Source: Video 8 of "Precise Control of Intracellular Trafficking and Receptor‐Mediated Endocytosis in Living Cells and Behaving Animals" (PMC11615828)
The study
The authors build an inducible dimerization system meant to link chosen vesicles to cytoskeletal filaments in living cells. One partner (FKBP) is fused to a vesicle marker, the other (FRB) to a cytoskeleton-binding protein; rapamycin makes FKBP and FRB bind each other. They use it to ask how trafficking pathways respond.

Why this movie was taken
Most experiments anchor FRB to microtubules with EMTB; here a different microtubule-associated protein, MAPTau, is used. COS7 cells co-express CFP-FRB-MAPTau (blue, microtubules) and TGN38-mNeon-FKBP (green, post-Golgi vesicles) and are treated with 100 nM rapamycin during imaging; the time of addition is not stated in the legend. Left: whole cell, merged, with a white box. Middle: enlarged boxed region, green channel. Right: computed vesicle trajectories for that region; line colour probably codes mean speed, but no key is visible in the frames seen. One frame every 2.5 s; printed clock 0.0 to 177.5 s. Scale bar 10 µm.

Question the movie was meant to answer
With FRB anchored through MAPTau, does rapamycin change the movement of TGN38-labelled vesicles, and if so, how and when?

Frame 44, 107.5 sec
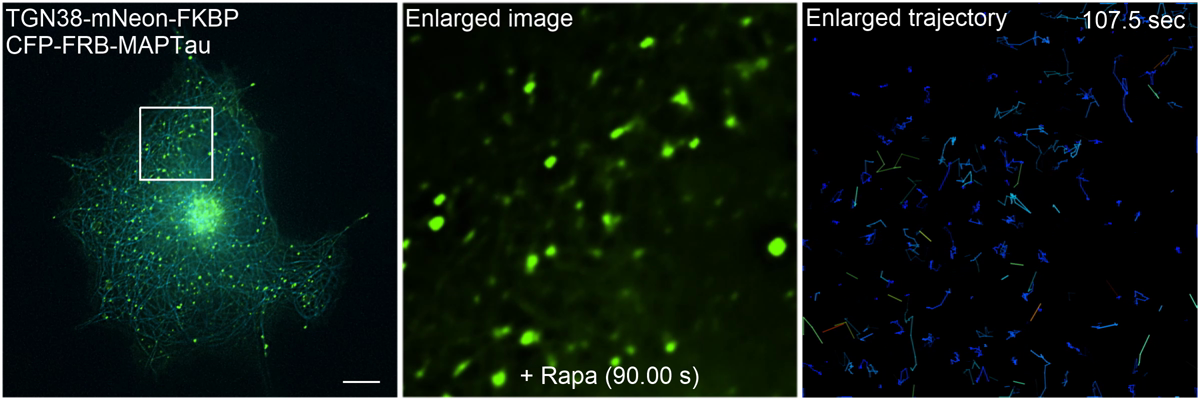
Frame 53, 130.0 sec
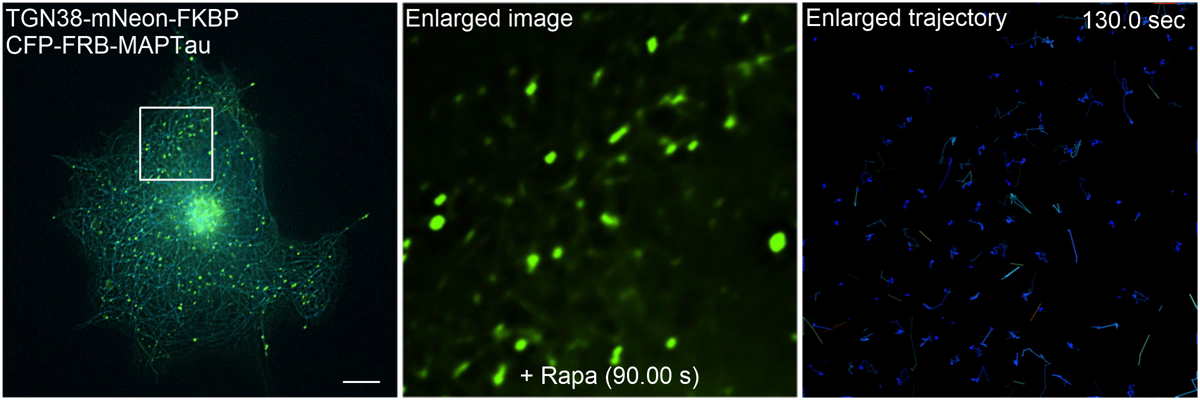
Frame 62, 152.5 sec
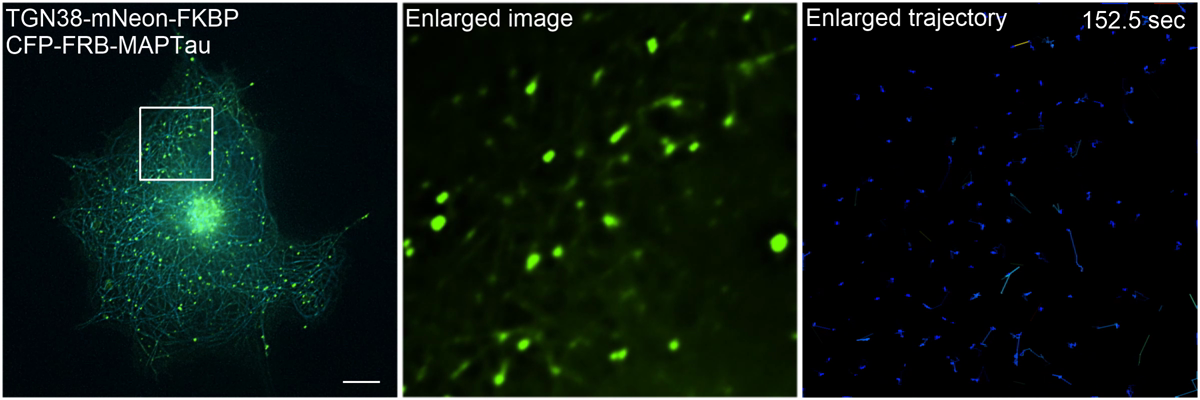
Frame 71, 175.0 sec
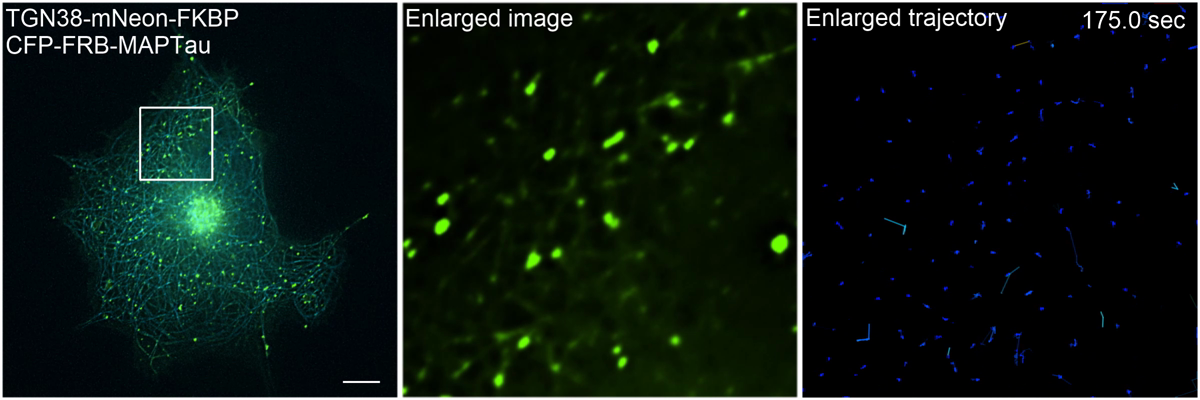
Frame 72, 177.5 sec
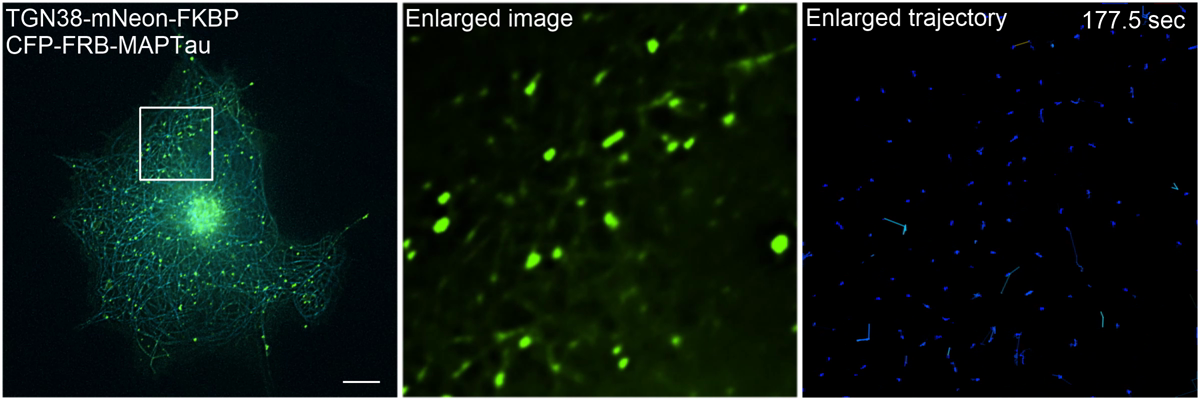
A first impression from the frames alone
A second, dim TGN38 pool becomes filament-like after rapamycin and keeps building after the carriers have stopped. Seen: before 90 s the space between carriers is a nearly even haze with dim puncta. From about 95 s faint lines and short dashes appear, strengthen past 130 s and keep their positions to the end. Most carrier arrest is over by about 100 s, so the two responses seem to have different kinetics. Established: TGN38 is a membrane protein, so a continuous line along a microtubule is not expected from free protein. Inference: the line could be many small vesicles, thin tubules, an ER or biosynthetic pool of TGN38 zipped onto tau-coated microtubules, or a soluble mNeon-FKBP fragment released by proteolysis. An ER pool would mean that the tool also ties down an untargeted organelle.

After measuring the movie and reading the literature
Drug also fastens faint background protein onto microtubules
In the one cell filmed, a drug that ties a Golgi-derived membrane protein to microtubules stopped the bright packages and also drew part of the faint signal between them onto microtubules as thin dashes; whether that faint signal is tiny vesicles, thin tubes or loose protein was not tested.

What the dim TGN38 signal consists of cannot be decided from these movies: no blot, ER marker or super-resolution image is available. What can be decided is that it responds.

TGN38 is a membrane protein that leaves the trans-Golgi in carriers and cycles through surface and endosomes (established). Here it carries FKBP, and rapamycin can join it to tau on microtubules. The paper counts the carriers that stop.

In the one MAPTau cell filmed, line-like structure between carriers nearly doubles after rapamycin and strong-line pixels nearly triple, while the median haze is unchanged. Carrier-masked green correlates with CFP at 0.02-0.08 before and 0.42 at the end, with shifted controls near zero. CFP sharpness does not rise at onset. The one EMTB TGN38 cell repeats the rise; one DMSO cell and one no-FKBP cell do not.

Some measurements weaken this. Several measures drift slightly upward before the drug. Contrast over late-defined masks also rises for LAMP1 and PCM1F2, whose line score does not, so I do not rest on it. Blob score rises as well as line score. The gibberellin TGN38 cell is equivocal.

The timing claim is not supported. Line contrast reaches half within about 2.5-10 s of the drug depending on template, and carriers become stable over about 10-40 s; published half time for carriers on tau is 17 s. Late growth exists, but focus may contribute.

I favour, at about even odds, small vesicles and thin tubules. Faint puncta and short tubules are present before drug and the late pattern is dashes and beads. TPD54 offers a precedent: apparently diffuse, it is shown by rapamycin capture to sit on 30 nm vesicles, with Rab11a and Rab37 co-captured; both Rab panels change in Video S4. That TGN38 rides such vesicles is inference.

A free mNeon-FKBP fragment is the main rival. The soluble control paints microtubules with similarly small gap depletion. It also fills the nucleus, and no comparably bright nucleus appears here, but the nucleus is unmarked and the haze measurements there are inconclusive. An ER pool is untested.

The paper reports the tethering, the soluble control and carrier speed; the examined text, Figures 1, S4, S5 and S8, and legends do not describe the faint lines. The effect is real in these cells and fits dimerization, but is largely what the tool was built to do. Its value is a caution: trajectories may undercount what is tethered.

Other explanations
1. Soluble mNeon-FKBP fragment: about 22%. For: soluble control paints microtubules within 10-20 s with similarly small gap depletion. Against: soluble protein strongly fills the nucleus (about 230 grey against 50 in cytoplasm) and no comparably bright nucleus is visible here. But no nuclear marker exists, and a presumed nuclear oval had slightly more haze than cytoplasm (7.8 against 7.2; late median 6 from 8, mean 8.0, inconsistent), so a minor free pool is not excluded.
2. ER/biosynthetic TGN38 held on microtubules: about 13%. For: overexpressed membrane protein, haze. Against: no ER-like net or nuclear rim seen before drug. No ER marker; untested.
3. Plasma-membrane TGN38 gathered on cortical microtubules: about 6%. For: TGN38 cycles through the surface (established). Untested.
4. Arrest alone makes existing dim carriers look sharper: contributes; sole cause about 5%. Against: single frames show new lines, and on-line grey rises while gaps fall.
5. Focus, bleed-through or display: about 4%. Against: CFP contrast does not rise at onset, pre-drug green-CFP correlation is low, 2 of 2 control cells flat. For: later gain could include focus; pre-drug drift is unexplained.

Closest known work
Nearest opened: PMC7039206 (passages): FKBP-TPD54, apparently diffuse, is trapped on mitochondria by rapamycin as about 30 nm vesicles; capture tau about 40 s; Rab11a and Rab37 co-reroute. Same: a dimerizer reveals haze as hidden vesicles. Differs: mitochondria, HeLa, and TGN38 not shown as cargo in the passages read. Left as new: dim TGN38 signal aligning on microtubules, identity unproved.
PMC11615828 (source, passages): same system; soluble mNeon-FKBP on microtubules; for TGN38 only carrier speed.
PMC12045599 (opened, passages): nanovesicle subtypes with transmembrane cargo such as ATG9A; TGN46 used as a Golgi marker in passages read.
PMC13692045 (opened, passages): trapping moves whole organelles by motor adaptors; no dim pool on microtubules in passages read.
PMC2845799 and PMC7090928 (abstract text only, not opened): adaptor rerouting to mitochondria; motor-independent membrane remodelling by microtubules.

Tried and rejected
Refocus at onset (CFP contrast does not rise). Constant bleed-through. All haze becoming lines (median and even area flat). A separate slow process (overlap, template-dependent t50). DMSO, or rapamycin without FKBP (1 cell each). My own arguments withdrawn: small gap depletion as evidence against soluble protein (soluble control similar), and late-mask contrast as a specific measure (rises in LAMP1 and PCM1F2 too). Rab11a and Rab37 rise late (t50 130-135 s); drug arrival unverified, so no marker ranking. Searches 26, 27, 29, 30, 36 found no direct precedent, within open-access titles and abstracts only.

